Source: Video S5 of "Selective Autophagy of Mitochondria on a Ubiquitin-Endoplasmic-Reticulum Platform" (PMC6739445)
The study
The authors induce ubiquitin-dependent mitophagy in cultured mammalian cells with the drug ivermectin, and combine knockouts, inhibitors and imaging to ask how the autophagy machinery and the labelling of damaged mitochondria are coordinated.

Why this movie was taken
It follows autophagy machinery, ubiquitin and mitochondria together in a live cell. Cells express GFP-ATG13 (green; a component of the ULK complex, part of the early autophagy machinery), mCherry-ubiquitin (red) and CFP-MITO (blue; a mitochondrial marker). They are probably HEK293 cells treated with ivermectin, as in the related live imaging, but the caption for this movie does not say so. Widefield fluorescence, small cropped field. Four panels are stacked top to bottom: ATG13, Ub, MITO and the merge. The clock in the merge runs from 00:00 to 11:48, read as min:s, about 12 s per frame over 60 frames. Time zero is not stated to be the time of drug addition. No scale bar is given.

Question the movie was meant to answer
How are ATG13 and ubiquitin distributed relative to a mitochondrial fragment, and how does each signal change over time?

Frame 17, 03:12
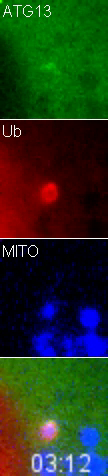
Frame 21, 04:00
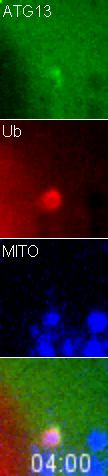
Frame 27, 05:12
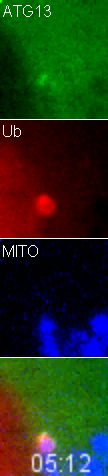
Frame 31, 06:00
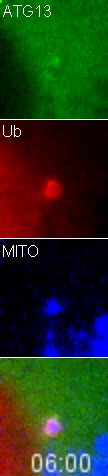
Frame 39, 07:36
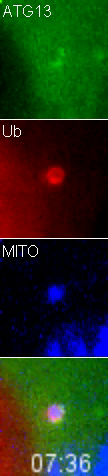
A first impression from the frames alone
ATG13 returns to nearly the same two rim positions after passing through single-site forms. Seen: two GFP-ATG13 puncta at 05:00 and again at 05:36 hold almost the same positions relative to the coat and the field. One is on the side away from the neighbour, the other about a third of a turn or more around the rim. Between them the notes record one short streak (05:12) and one bright cap (05:24). The fragment hardly moves. Inference: free rotation would not easily restore the same geometry. The sites may have memory: a persistent seed, an adaptor-rich ubiquitin patch, or a fixed ER contact that reloads ULK complex. Known: repeated ATG13 rounds on targeted mitochondria are read as nucleation on surface not yet covered, which predicts new places rather than the same ones. The notes favoured rotation from 05:36 on, so this is a different reading of the preceding interval.

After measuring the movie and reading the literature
ATG13 spots briefly match on a resting mitochondrion
On one damaged mitochondrion, two spots of the autophagy protein ATG13 sit at almost the same places 36 seconds apart, but one spot had stayed there and the other moved about, so this single match does not show that the protein remembers its sites.

The autophagy protein ATG13 lands on a ubiquitin-coated mitochondrial fragment as one or two bright spots. The first reader saw the two spots of 05:00 in the same places at 05:36 and asked whether the sites have memory. This is one match on one fragment, and the causes offered (seed, adaptor patch, ER contact) cannot be tested in this movie.

The match is real. The spots lie at 102° and 335° in frame 26 and at 95° and 331° in frame 29, about a pixel apart and 9 to 19 SD above noise. The coat registers with almost no shift, and the ATG13 profiles correlate at 0.95, second of 130 pairs. The frames are not copies.

'Returns' is half right. The upper spot is present in 13 of 14 frames from 20 to 33, so it did not leave between the two frames. The lower-right spot did vanish and come back, but in frames 25 and 30 the second spot is about 50° away, and it later reaches 180°. With the real upper angles kept, a match this close arises in 27% of simulations if the second angle is random and 42% if it wanders.

Some measurements go the other way. The pair named in advance would match in under 1%, and a wandering spot returns within 4° after three steps in only 4.5%. The second spot also visits 331-359° three times, so a broad preferred side is possible.

Rotation is not excluded either. The order 283, 335, 331, 279° in frames 25, 26, 29 and 30 is what a cup rocking out of plane and back could give, and summed ATG13 does not collapse when the second spot is lost.

In 0 of 3 other movies do ATG13 angles persist over 30-36 s, although S6 is a weak test and none tested a two-spot return.

One lead survives new controls. ATG13 lies on the ubiquitin-bright side (0.59, 35 frames). This holds with an independent mitochondrial centre (0.47, 22 frames), and the lobe stays in frame 24 when ATG13 is almost gone. It concerns the upper arc of one fragment, is weaker in motion, and says nothing on cause.

The paper reports on-off ATG13 starting from different regions; Fig. S4C skips 05:00, and Fig. S5C draws several patches. The follow-up model (PMC8143212) puts new rounds on LC3-free surface, which cannot be checked here without LC3. I judge the observation confirmed and the memory reading not supported.

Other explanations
A. Reloading at remembered places, at least for the second site: about 15%. For: the match within error; three visits to 331-359°. Against: adjacent visits at 283° and 279°; ubiquitin at 320-340° is not enriched (0.96 and 1.03 of the rim mean in frames 26 and 29).
B. Rigid rocking of one ATG13 cup or ring out of plane and back: about 10%. For: frames 25, 26, 29, 30 read 283, 335, 331, 279°, near-symmetric in time; summed ATG13 is 11310, 8454, 9616, 8383 in frames 26-29, so it does not collapse when the second spot vanishes. Against: the ubiquitin profile of frame 26 correlates 0.80, 0.73, 0.92 with frames 27-29, which speaks against a large in-plane turn but not a rock. The first reader's step that rotation would not easily restore the geometry is not safe.
C. Artefact: about 5%. Against: spots 9-19 SD, no saturation, no copied frames. Channel lag can still shift angles.
D. ATG13 sits on the ubiquitin-bright side (an added lead, not exclusive). Same-frame correlation 0.59 in 35 frames; shifted-null 95% range -0.17 to 0.18, none of 2000 as high. It holds when ATG13 is read around the mitochondrial centre and ubiquitin around its own (0.47, 22 frames), and independent centre jitter only lowers it (0.50, 0.38, 0.24 at 1, 2, 3 px), so shared centring is not the main cause. The lobe is 1.25 of the mean in frame 24 when ATG13 is almost absent, against bleed-through. It is weaker in motion (0.40) and does not explain the second site.

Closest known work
Nearest: PMC6739445 (source, opened). Same movie and same on-off, multi-site ATG13. Left as new: an angular reading of one fragment, with one near-exact match and a patch kept on the ubiquitin-bright side at rest.
PMC8143212 (opened): same lab, cells and drug; repeated ATG13 peaks modelled as nucleation on LC3-free surface, new domains forming away from the main structure; follows intensity, not angle. Without LC3 here, a revisit after 36 s does not contradict it.
PMC11574277 (opened): liquid-like optineurin sheets on ubiquitinated mitochondria redistribute to contacting mitochondria and isolation membranes; a possible mobile patch, but in Parkin mitophagy and without ATG13 return.
PMC10907724 (abstract) and PMC9936261 (opening), not opened: leads only.
Six searches found no measurement of ATG13 returning to the same rim angles.

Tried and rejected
Copied frames, defocus and saturation: rejected. 'Hardly moves': true only as net displacement. Two fixed addresses: second spot is about 50° off in adjacent frames. Persistent angles in S3B, S6, S4A: not found at 30-36 s. The measure can see persistence (0.96-0.99 at 1 s in S3B; 0.59 at 36 s in the rest phase here), but S6 is already low at 10 s (0.16), so its null is weak; S4A gives 0.41 at one frame. Bleed-through and shared centring as sole causes of the ubiquitin link: unlikely. Failed runs: a check (array mismatch after registration; redone in 21), checks (no output; redone in 39-40).

